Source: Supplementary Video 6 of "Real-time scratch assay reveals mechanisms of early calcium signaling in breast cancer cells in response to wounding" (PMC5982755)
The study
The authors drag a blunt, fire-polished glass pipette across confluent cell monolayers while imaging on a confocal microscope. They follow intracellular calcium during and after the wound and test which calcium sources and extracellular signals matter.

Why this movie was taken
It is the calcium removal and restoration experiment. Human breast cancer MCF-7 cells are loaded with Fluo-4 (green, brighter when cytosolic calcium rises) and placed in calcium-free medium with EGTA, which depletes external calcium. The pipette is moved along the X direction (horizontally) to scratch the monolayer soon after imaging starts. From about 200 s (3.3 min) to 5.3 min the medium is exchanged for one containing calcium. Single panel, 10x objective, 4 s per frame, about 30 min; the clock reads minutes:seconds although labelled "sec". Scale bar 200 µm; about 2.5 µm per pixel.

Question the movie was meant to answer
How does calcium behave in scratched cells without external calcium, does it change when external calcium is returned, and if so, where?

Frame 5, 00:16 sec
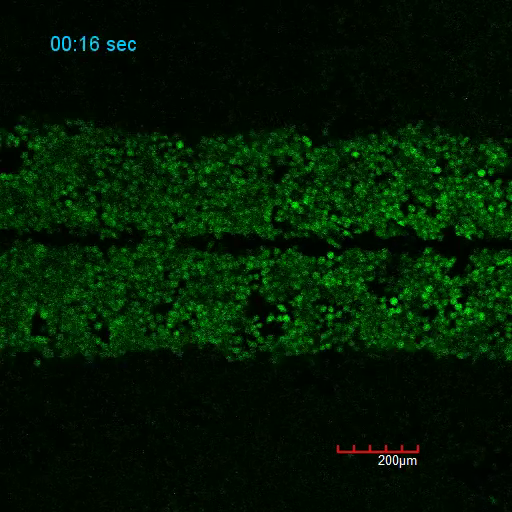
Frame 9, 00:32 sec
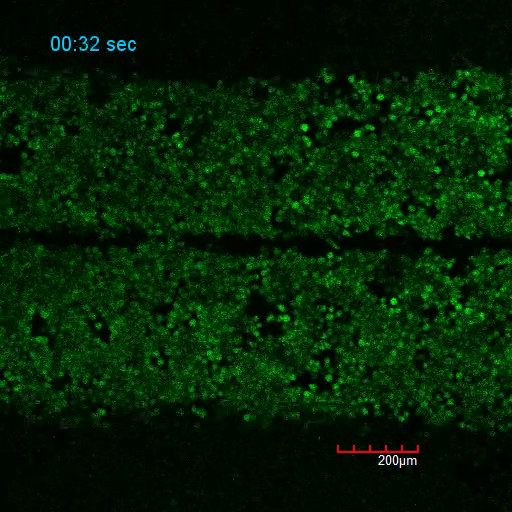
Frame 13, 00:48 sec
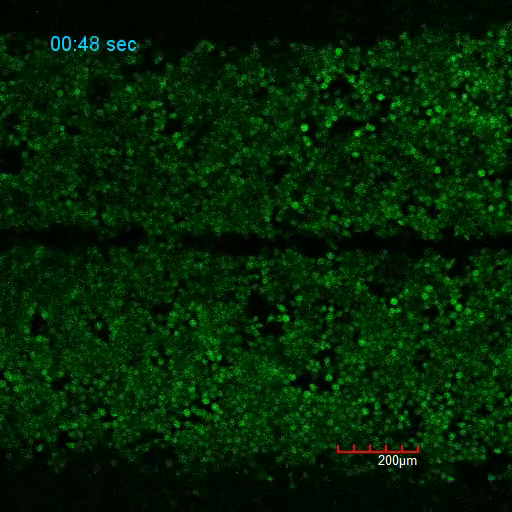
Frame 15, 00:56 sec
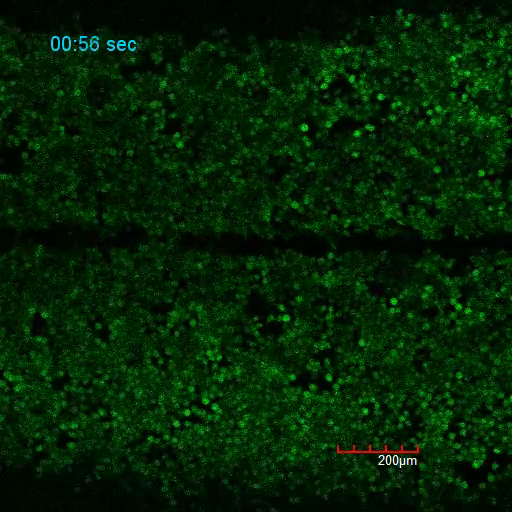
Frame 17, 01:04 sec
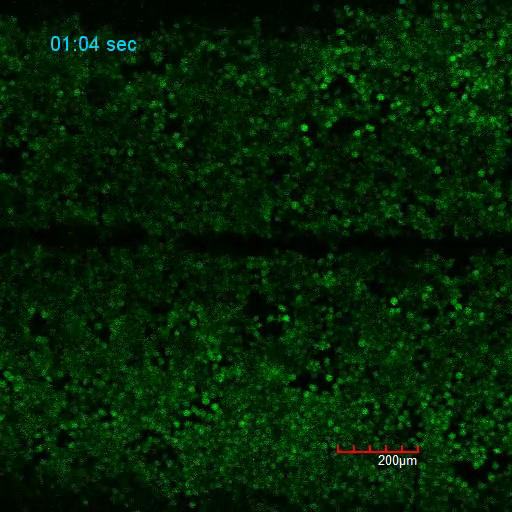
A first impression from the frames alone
The front may outrun a single burst of ATP spreading passively. Seen: the front reaches about 280-290 µm at 16 s, 410-460 µm at 32 s and 500-570 µm at 48 s, so distance squared over time stays roughly constant. Established: ATP diffuses at a few hundred µm²/s in water, and after one brief release from a line the distance at which it crosses a fixed threshold should grow more slowly than the square root of time, because the log term shrinks. Inference: the roughly constant ratio, with an effective distance squared/(4t) above 1000 µm²/s, hints at continuing release from the wound, weak ATP regeneration by responding cells, or fluid dragged by the pipette. The earlier notes took the square-root growth as evidence that little relay is needed. This is a stricter test and leaves relay more open.

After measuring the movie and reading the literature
Wound calcium front spreads like diffusion; source unresolved
After a scratch in calcium-free medium the calcium signal spreads roughly with the square root of time, as diffusing ATP would, but the two comparable movies disagree on whether the ATP came in one burst or leaked out for longer, and neither shows a cell-to-cell relay at constant speed.

When a pipette crosses this MCF-7 layer in calcium-free medium, a band of high calcium opens from the scratch. Frame-by-frame tracking confirms the first reader's numbers: 288 µm at 16 s, 441 at 32 s, 549 at 48 s on side average. The front slows from 21 to roughly 5 µm/s, with an averaged exponent of 0.50-0.53. The observation is real.

The inference, that the front outruns a single burst, is not settled, and the better-timed movie speaks against it. Video 4 repeats the condition at 2 s with the pipette visible. Starting the clock at the measured tip, a moving burst at D=200-300 µm²/s fits the side average to 8.7-8.8 µm, and longer release is worse (13.5-17.8). Starting 2 s earlier, which the width of the bulb makes plausible, reverses the result: burst 14.8-20.2, release about 8.6-10.

In the main movie the comparison leans the reader's way. With start time free, a steady source fits the average to 6.0 µm and a D=300 burst to 18.2; a 20 s release constant gives 6.9. So longer release wins in 1 of 2 movies. By side it wins in 2 of 4, nearly ties in 1 and loses in 1.

The sides are the deeper problem. Exponents are 0.43 and 0.57 in the main movie and 0.49 and 0.37 in Video 4. Differences of tens of micrometres between sides exceed the difference between models. Flow, wound-centre error or uneven cells could cause them; none was tested. The reader's effective distance²/4t above 1000 µm²/s is not evidence by itself: a burst seen by sensitive cells gives the same size and falls only 8% in this window.

A relay gains no positive support. A strong one should approach constant speed; linear fits miss by 28-43 µm, and in control medium the front stalls on one side. Weak regeneration was not modelled and remains possible, since response amplitude stays high with distance. Apyrase confines the signal, so ATP is needed, but ATP was never imaged.

The paper plots the curved fronts in Fig 5D and guesses at more ATP release without calcium. Passive spread from a continuing ATP source was already proposed for astrocytes. What is left is a front-time fit in another cell type that cannot yet tell burst from leak. Sub-second imaging with visible contact, beads and an ATP sensor would decide.

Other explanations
1. Single burst, realistic D (about 40%). For: Video 4 average with tip timing, and Video 4 lower side under both start times (11-20 versus 13-30 µm for release, D=200-300); main upper side at D=200 nearly ties square root (10.9 versus 10.2). Source is affordable: ln T about 8.8 at D=300 means roughly 1000 µm² of wounded cross-section at millimolar ATP for a threshold of a few tenths µM (my arithmetic, assumed values). Against: main average and lower side (18.2 versus 6.0; 24.7 versus 10.8); Video 4 upper side (17.5-23.0 versus about 11).
2. Fluid movement, wound-centre error or uneven cells (about 50% as contributor, 10% as sole cause). For: Video 4 lower front ahead by 30-80 µm within seconds, the lead then mostly shrinking; control similar early; exponents 0.49 and 0.37. Against a single drag mechanism: main movie starts symmetric and diverges later.
3. ATP regeneration by responding cells (about 10% for a material part). For: amplitude stays high with distance (54 to 33 above, 47 to 42 below at 430 µm; Fig 5C); main lower exponent 0.57. Against: speed does not level off clearly, linear fits miss by 28-43 µm, control stalls on one side. High amplitude also fits unhydrolysed ATP. Weak regeneration was not modelled and is not excluded.
4. Start-time and 4 s sampling error: changes burst versus release, not the decelerating shape.

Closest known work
Nearest: PMC5640625 (opened by keyword passages): astrocyte waves; distal part is passive ATP diffusion, read as continuous release because sensor cells do not decline with distance, and against regeneration; Ca-free wave 9.1 µm/s. Same: passive ATP spread, similar speed, the same question of continuous versus transient release. Differs: astrocytes, no front-versus-time source fit in the passages read. What is left as new: only the front-time fits in MCF-7, which do not decide the source. It cites a partly regenerative diffusion model (Macdonald 2008), not opened.
PMC2857883 (opened): scraped A549 layers, wave distance versus time to 40 s, ATP from injured cells needed; title attributes enhancement to bystander release. No source model in the part read.
PMC7781602 (passages): theory; passive spread as square root of time, relays asymptotically at fixed speed.
PMC8307140 (passages): lytic ATP bursts, no wound front.
PMC12417878, PMC4162354 (search openings only): connexin hemichannel ATP release.

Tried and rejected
Constant-speed front: rejected. Distance²/(4t) above 1000 µm²/s as evidence alone: rejected, since a synthetic D=300 burst (start 3 s) gives 6079, 5908, 5617 µm²/s at 16, 32, 48 s on the same clock, a fall of only 8%.
Corrected from my first draft: I had said longer release fits Video 4 as well as a burst under either start time; a check shows it is worse under the tip-timed start.
First moving-source fit gave no output (redone). Free-D burst fits often ran to bounds and are not used. Outputs of checks were cut at 6,000 characters. Video 2 was used only to 40 s and not model-fitted. Only the apyrase movie served as a no-spread control. Not opened: Videos 1, 3, 5, 8.

